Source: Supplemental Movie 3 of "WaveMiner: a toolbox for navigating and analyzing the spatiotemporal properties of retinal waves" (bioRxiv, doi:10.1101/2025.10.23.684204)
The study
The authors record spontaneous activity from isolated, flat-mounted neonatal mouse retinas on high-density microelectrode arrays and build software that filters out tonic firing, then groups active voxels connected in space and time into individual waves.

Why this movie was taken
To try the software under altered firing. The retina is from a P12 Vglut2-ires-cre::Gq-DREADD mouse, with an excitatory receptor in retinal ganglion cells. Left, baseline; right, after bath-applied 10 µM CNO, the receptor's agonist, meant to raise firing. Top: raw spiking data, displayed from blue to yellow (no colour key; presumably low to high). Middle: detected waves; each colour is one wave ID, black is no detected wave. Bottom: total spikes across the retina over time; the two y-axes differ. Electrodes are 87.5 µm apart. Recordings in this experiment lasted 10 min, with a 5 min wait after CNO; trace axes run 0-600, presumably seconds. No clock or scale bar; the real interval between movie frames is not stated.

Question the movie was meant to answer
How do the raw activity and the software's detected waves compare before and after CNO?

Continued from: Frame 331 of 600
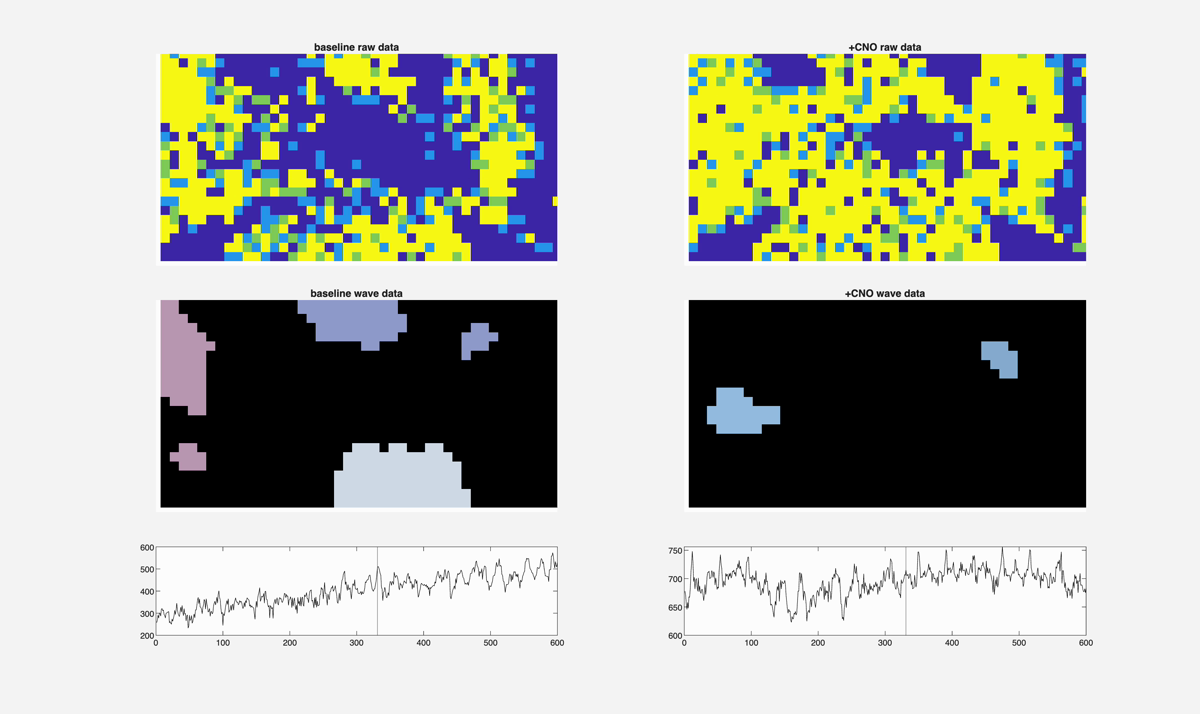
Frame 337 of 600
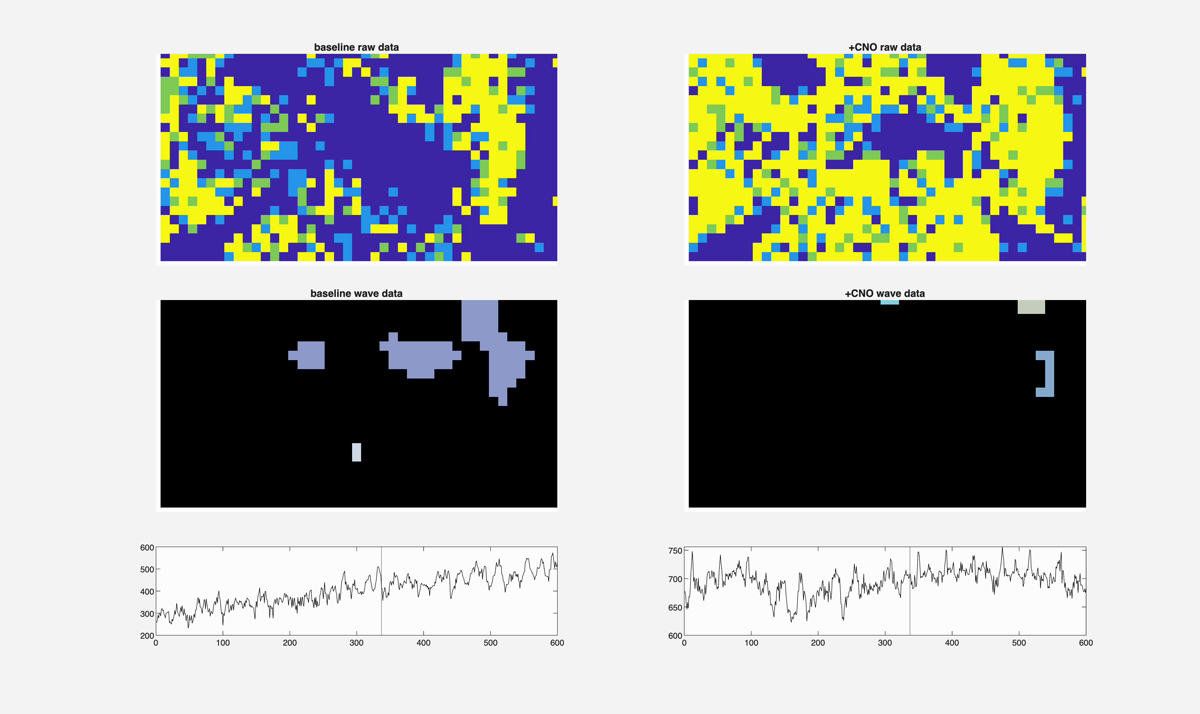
At baseline, ganglion cells are shutting down behind several active fronts, and active electrodes fall from a peak near 500 to roughly 415. The dome went silent first at the lower margin, where it had ignited; its inner edge kept bursting, then dwindled to a speck beside the quiet centre. That order fits refractoriness at the origin, with spread failing where tissue responds poorly. The upper-margin burst likewise moved inward as its starting cells quieted. By frame 336 it met the growing burst in the opposite flank through newly active cells between them. So their shared ID reflects real contact as well as linking, though they began apart.

With CNO, about 710 electrodes stay active and the modest wave faded. A small burst in the opposite flank moved outward about five electrodes (0.4 mm), leaving a thin bracket with its inner side off. Sequential recruitment and shut-off therefore persist under tonic drive, over a smaller detected area than at baseline.

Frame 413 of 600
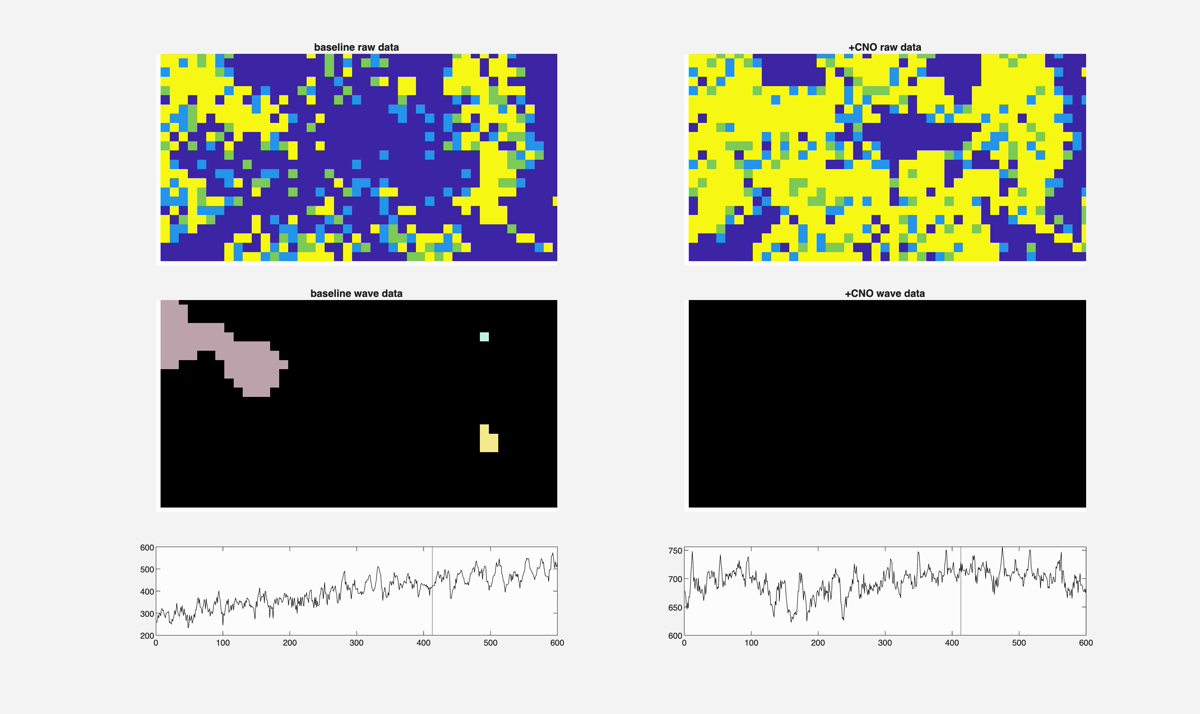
At baseline, ganglion cells are starting another wave in the first flank, where the upper corner had thinned to scattered firing by frame 400. Bursting has now filled it and reaches inward as an arm. This corner also burst near frame 350 and more weakly near 385, fitting recovery within about 15–25 frames. In between came one of the longest waves yet. Spots in the opposite flank and at the upper margin fused by frame 355, and by 358 a band of 186 electrodes (1.4 mm²) ran from that flank past the upper margin into inner tissue near the first flank, where it broke up. Inner cells can therefore be recruited at baseline, although the centre is not. One ID persists in the opposite flank from about frame 349 to 389 while its patches change place, more likely linked bursts than one long wave.

With CNO, only modest waves appeared, yet activity rose briefly to about 750 electrodes near frames 350 and 391, about 41 frames apart, like the rise near 309. Territories across the array took part, so some shared drive or excitability must vary; its source is not shown. No wave is detected now while about 730 electrodes are active. High output alone clearly does not make a wave, though tonic drive may still mask bursts.

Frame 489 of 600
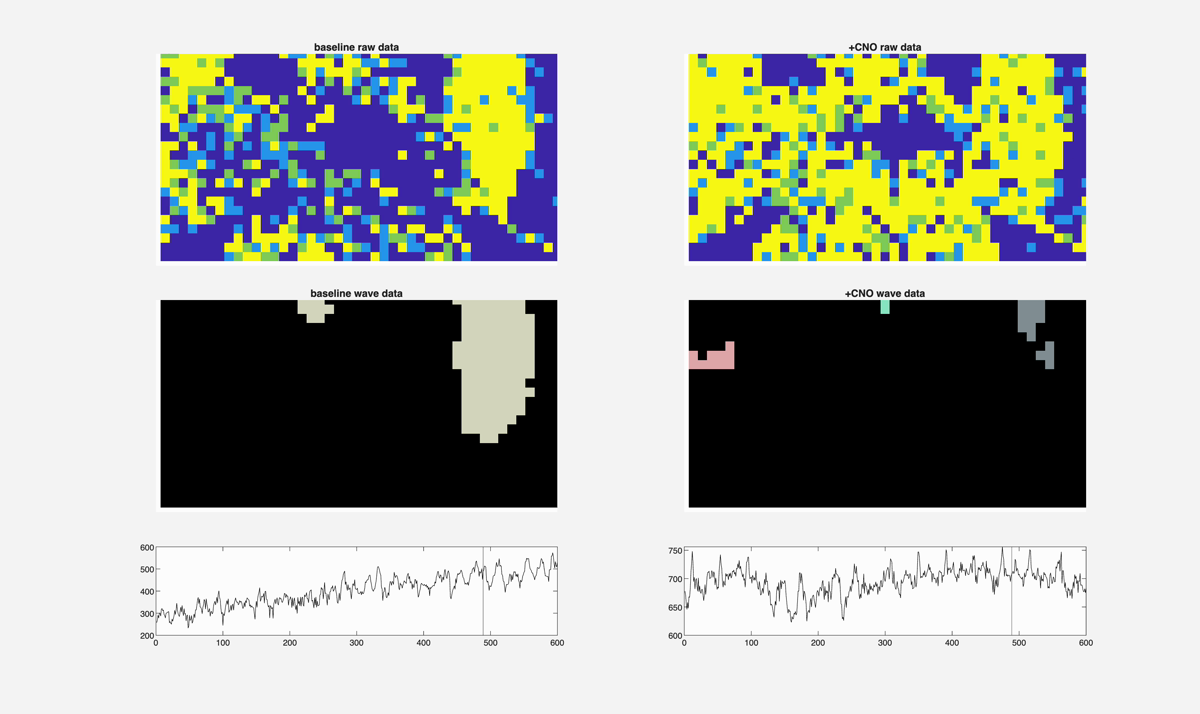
At baseline, ganglion cells complete a round of bursting, lull together and re-burst. The opposite flank did so quickly: it filled by frame 422, thinned to a small patch by 428, re-burst as a crescent reaching inward at 437, broke up by 441 and refilled its upper part by 451. These peaks are about 14–15 frames apart, so this flank can recover faster than the corner of the first flank, and its one ID probably links successive bursts. No wave remained at 464, when the flank thinned, yet it has since refilled. Meanwhile a lower-margin patch moved inward, detaching from its origin. Even that wave-free lull has over 400 active electrodes, above most early values, so rising tonic activity probably contributes to the drift.

With CNO, no wave at all was detected at frames 429–443, although activity rose across the array to nearly 740 electrodes near 432. Waves returned at the upper margin and in the opposite flank by 452. Another rise, to about 755 near frame 475, came with patches of about 20 electrodes or fewer. These rises keep the 41–43 frame spacing, so territories still share slow changes in excitability that the software does not class as waves. Small waves now appear in both flanks.

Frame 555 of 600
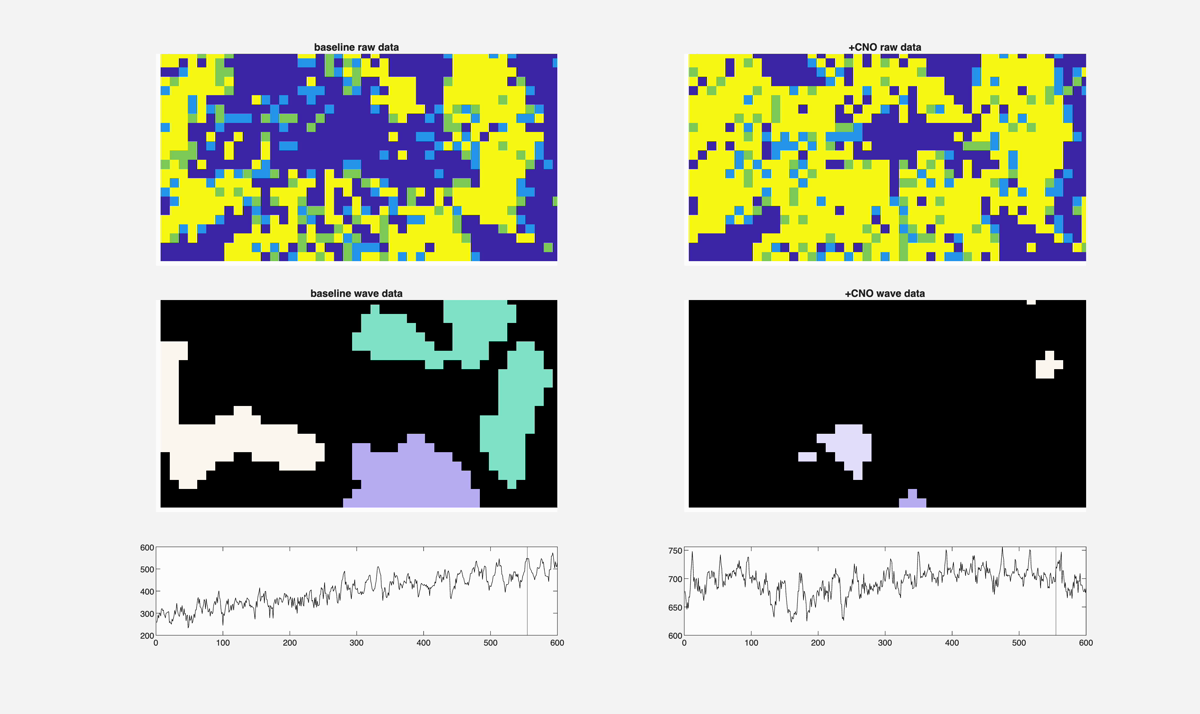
At baseline, ganglion cells in separate territories now burst and pause in overlapping rounds. Waves filled both flanks and the lower margin around frames 511 and 533, though the first flank only in part, and few or none were detected near 500, 522 and 544. Active electrodes swing between roughly 400 and 550, giving a rhythm of about 20 frames. A shared recovery time, probably of bipolar-cell synapses, could align sites that ignite separately; direct relay could too, because the opposite flank and lower margin burst side by side at frame 529. Bursting is now more widespread than at any earlier frame, with about 347 electrodes in waves: the first flank sends a broad arm inward, a dome occupies the lower margin, and the upper margin joins the opposite flank, while the centre stays silent. These large swings suggest that stronger coordinated bursts, not just tonic firing, feed the drift. The opposite flank's lower part kept firing at 544 with only small patches detected, probably bridging successive bursts under one ID.

With CNO, about 700 electrodes stay active without comparable lulls, but activity rose briefly to about 750 near frame 516, again some 41 frames after the last such rise. A small ID flickered in the opposite flank through frame 544, and a modest patch has arisen in lower inner tissue. Local coordination and slow shared swings survive, but the widespread detected rounds do not, whether masked or disrupted by tonic drive.

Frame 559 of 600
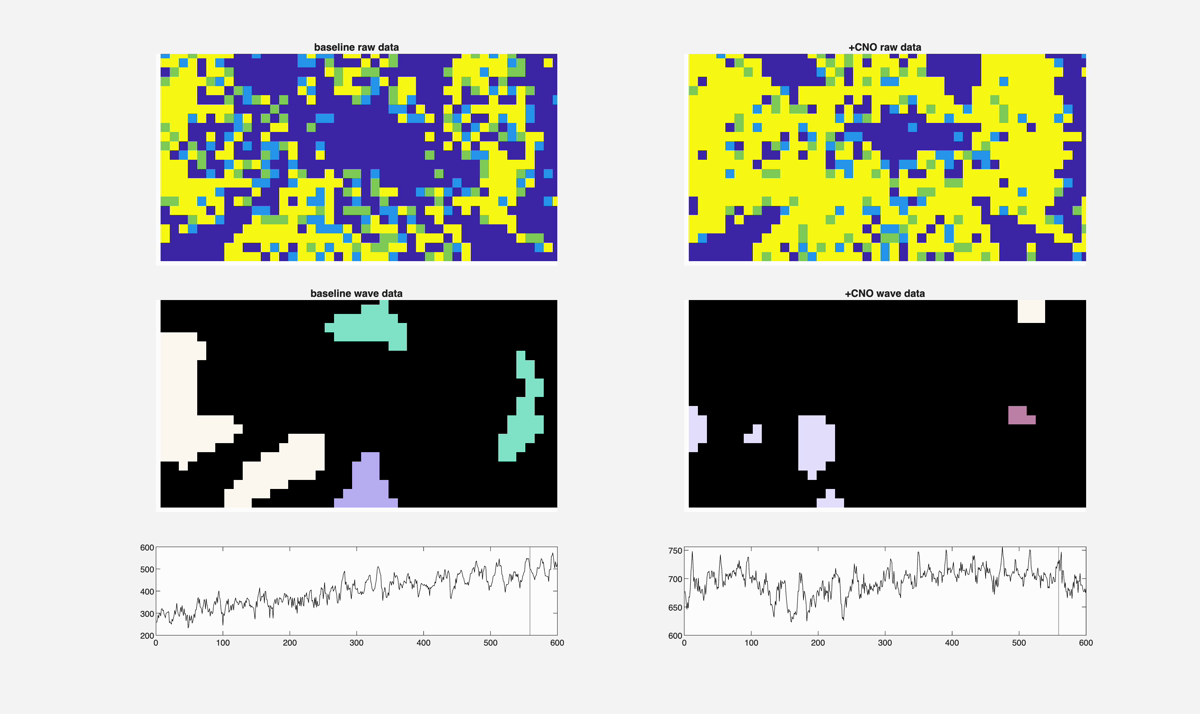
At baseline, ganglion cells are ending the near-synchronous round unevenly: some fronts collapse while others advance. The dome shuts off first at the middle of the lower margin, splits in two and then loses the half nearer the opposite flank. The earlier dome also went quiet first at the margin, so this fits refractoriness where activity started, although this dome's ignition was not shown. The first flank's inward arm detaches and reaches the lower margin as bursting broadens behind it. It never merges with the dome, perhaps because the tissue between is still recovering. The opposite flank thins to a crescent and its upper corner drops out, while the upper-margin burst shifts about three electrodes (0.26 mm) toward the first flank.

With CNO, active electrodes rise to about 725 as more sites fill in. The inner patch hollows, then shifts about four electrodes (0.35 mm) toward the first flank, yet the tissue it leaves still fires strongly. Recruitment therefore continues. Any quieting behind it is not visible here, but most of these sites sit at the display's ceiling, which would hide a partial decline.

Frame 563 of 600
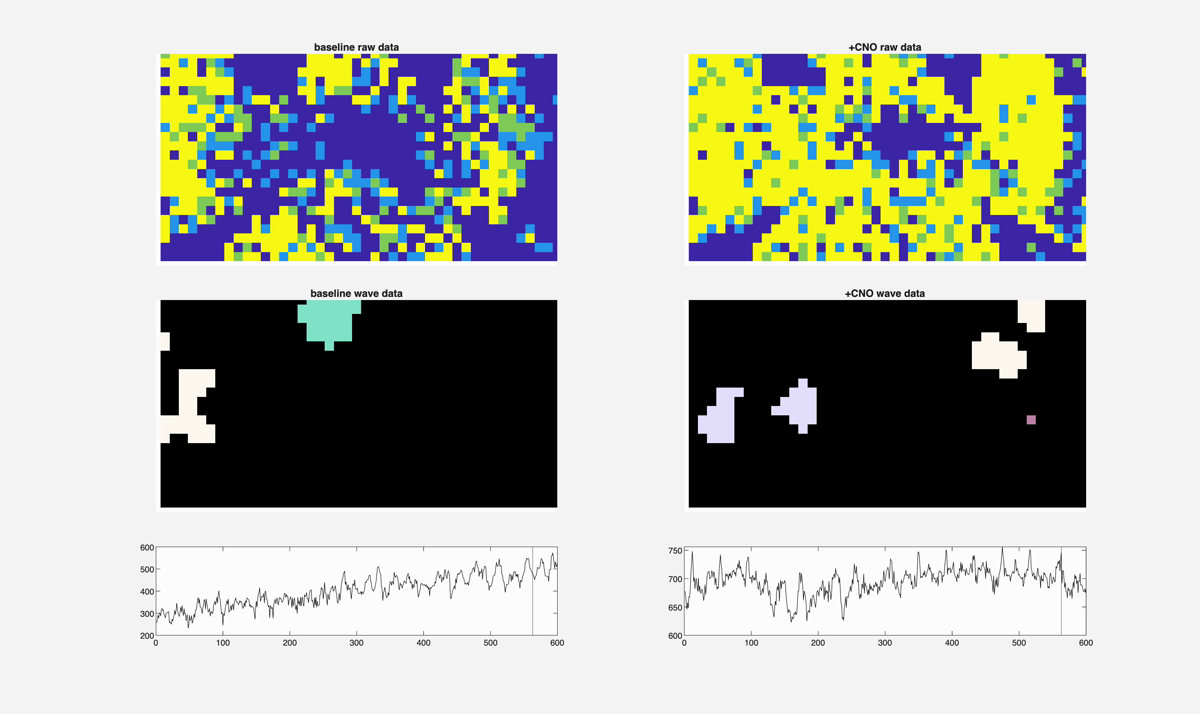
At baseline, ganglion cells are finishing the near-synchronous round, while the upper-margin burst restarts. The opposite flank's crescent dropped out of detection first, then the dome, and the inward arm withdrew to the lower margin before ending. The first flank's wave held until frame 562, then collapsed to patches. Some spiking continues in all these places, so coordinated bursting has ended without complete silence. The upper-margin burst shrank, then expanded toward the first flank, its centre shifting about five electrodes (0.4 mm), probably into rested tissue.

With CNO, bursts are clearly travelling while about 745 electrodes are active, the latest of the brief array-wide rises, some 46 frames after the one near 516. From the opposite flank's upper margin, one burst extended inward for roughly six electrodes (0.5 mm), and its connecting tract then dropped out. The trace cursor advances one unit per frame over a 10-min recording, so frames are about one second apart and this is about 0.13 mm/s, near the 0.15–0.2 mm/s reported for waves of this age (PMC4861735). In the first flank, patches approached each other, and two joined briefly before the link vanished. The generator therefore still recruits cells in sequence.

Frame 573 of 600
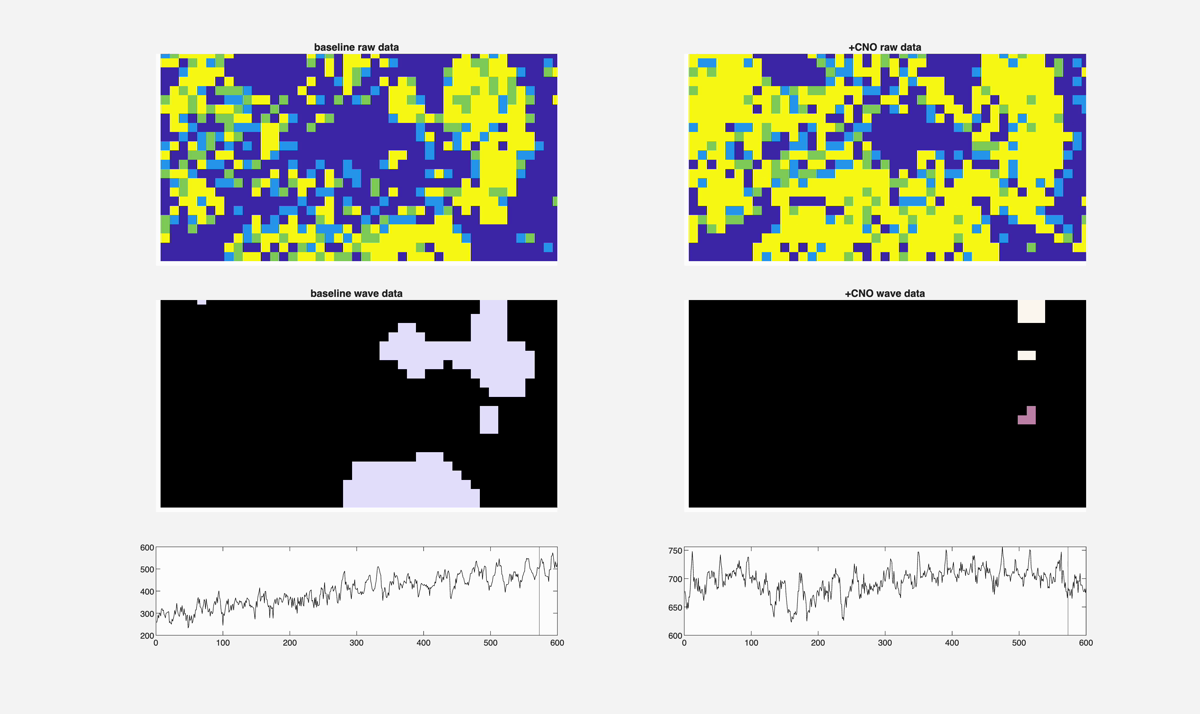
At baseline, ganglion cells start the next widespread round on schedule, supporting the roughly 20-frame rhythm. The first flank and upper margin have dropped out of detection, while the opposite flank's upper margin ignites at frame 564 and sends bursting inward. At the lower margin, a dome appears by frame 570 and widens from about six to 15 electrodes (1.3 mm) by now. It spreads mainly toward the first flank, about 0.6 mm in three frames, because its other side meets a notch that stays silent with and without CNO, probably a relieving cut. It begins near the half of the earlier dome that shut off first, so the longest-rested tissue probably reignites first. The sites share an ID despite starting apart, again suggesting linkage.

With CNO, the inward-travelling burst briefly reconnects with the margin, then collapses by frame 568, leaving mainly a marginal patch. Active electrodes fall from nearly 750 to about 685 as inner tissue near the first flank thins. Some quieting therefore does follow these bursts, although fading shared drive could also contribute.

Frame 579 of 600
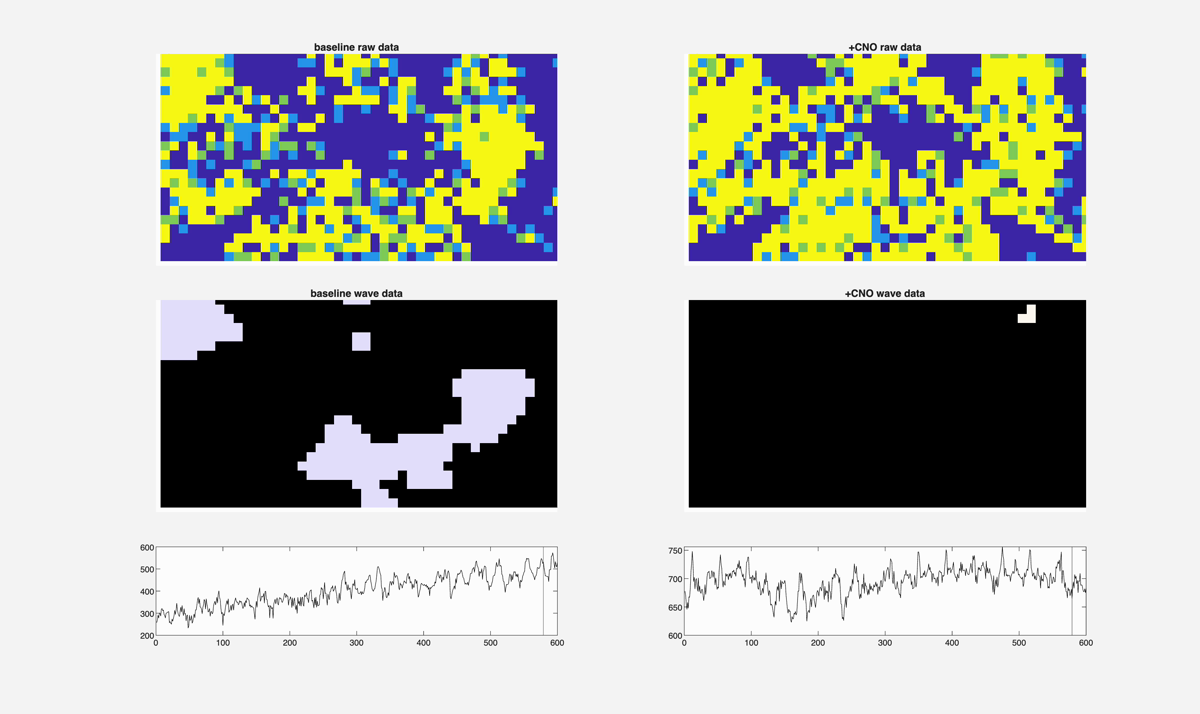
At baseline, ganglion cells relay the new round through touching fronts that shut off behind. The opposite flank's burst leaves the upper margin by frame 574 and moves down. By frame 575, newly recruited cells between it and the dome join the two into one band, and at 576 this covers 212 electrodes (1.6 mm²), the largest single patch so far. Their shared ID therefore now reflects real contact as well as linkage, although they began apart. The dome keeps advancing inward and toward the first flank, about five electrodes (0.4 mm), then shuts off at much of the lower margin where it began, again fitting refractoriness at the origin. The opposite flank's inward arm detaches and drifts about 0.5 mm toward the first flank before dwindling, probably as recruitment fails. Meanwhile a speck in the first flank's upper corner grows into a block nine electrodes wide.

With CNO, the marginal patch shrinks to a few electrodes and no new wave is detected. The first flank fills with strong firing nonetheless, consistent with drug-driven activity that is sustained or too poorly separated in time to count as a burst.

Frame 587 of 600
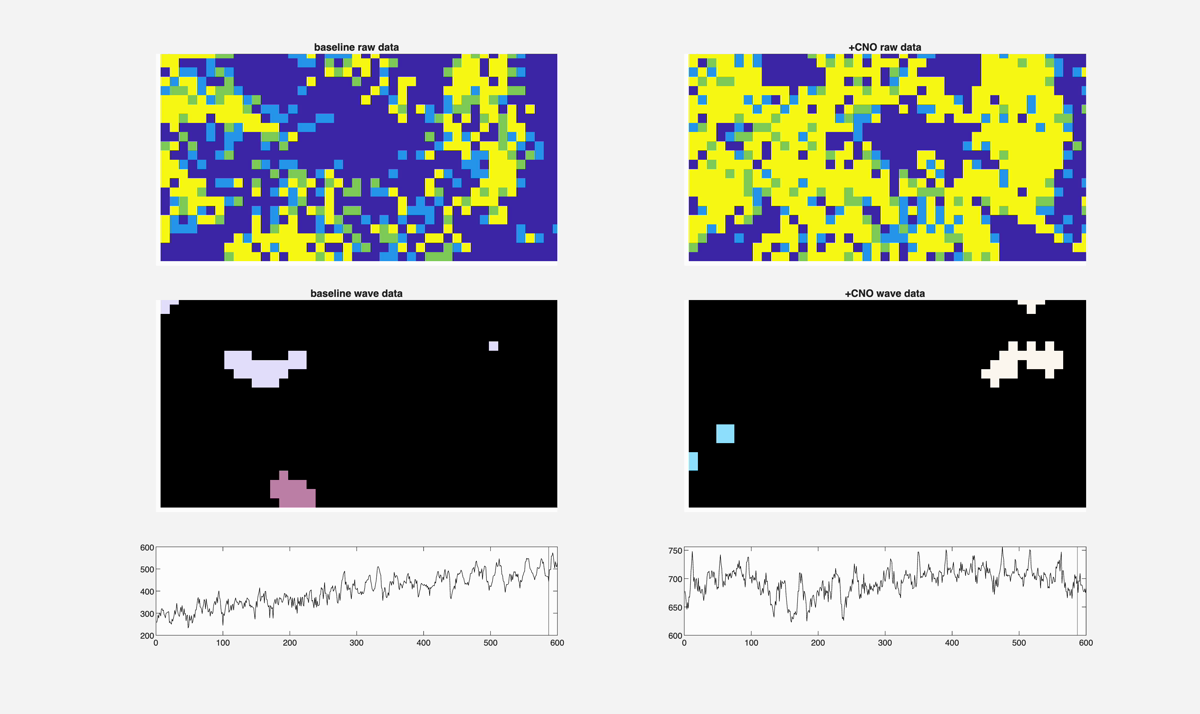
At baseline, ganglion cells end this round by shutting off behind most fronts, while one front still travels. The band joining the dome to the opposite flank breaks by frame 580, and the dome is gone by 582. The opposite flank's burst narrows and fades to one detected electrode, though many cells there still fire. The first flank's corner sends an arm inward, its leading edge advancing about seven electrodes (0.6 mm), fastest in the first three frames. The arm detaches as the corner dies back, fitting recruitment ahead and refractoriness at the origin. A separate ID grows from a speck along the lower margin, where the dome had not reached, probably in rested tissue.

With CNO, specks in the opposite flank merge by frame 586 into an irregular band about nine electrodes wide. The first flank yields only specks despite dense firing, so strong drug-driven output still does not by itself produce a detected wave.

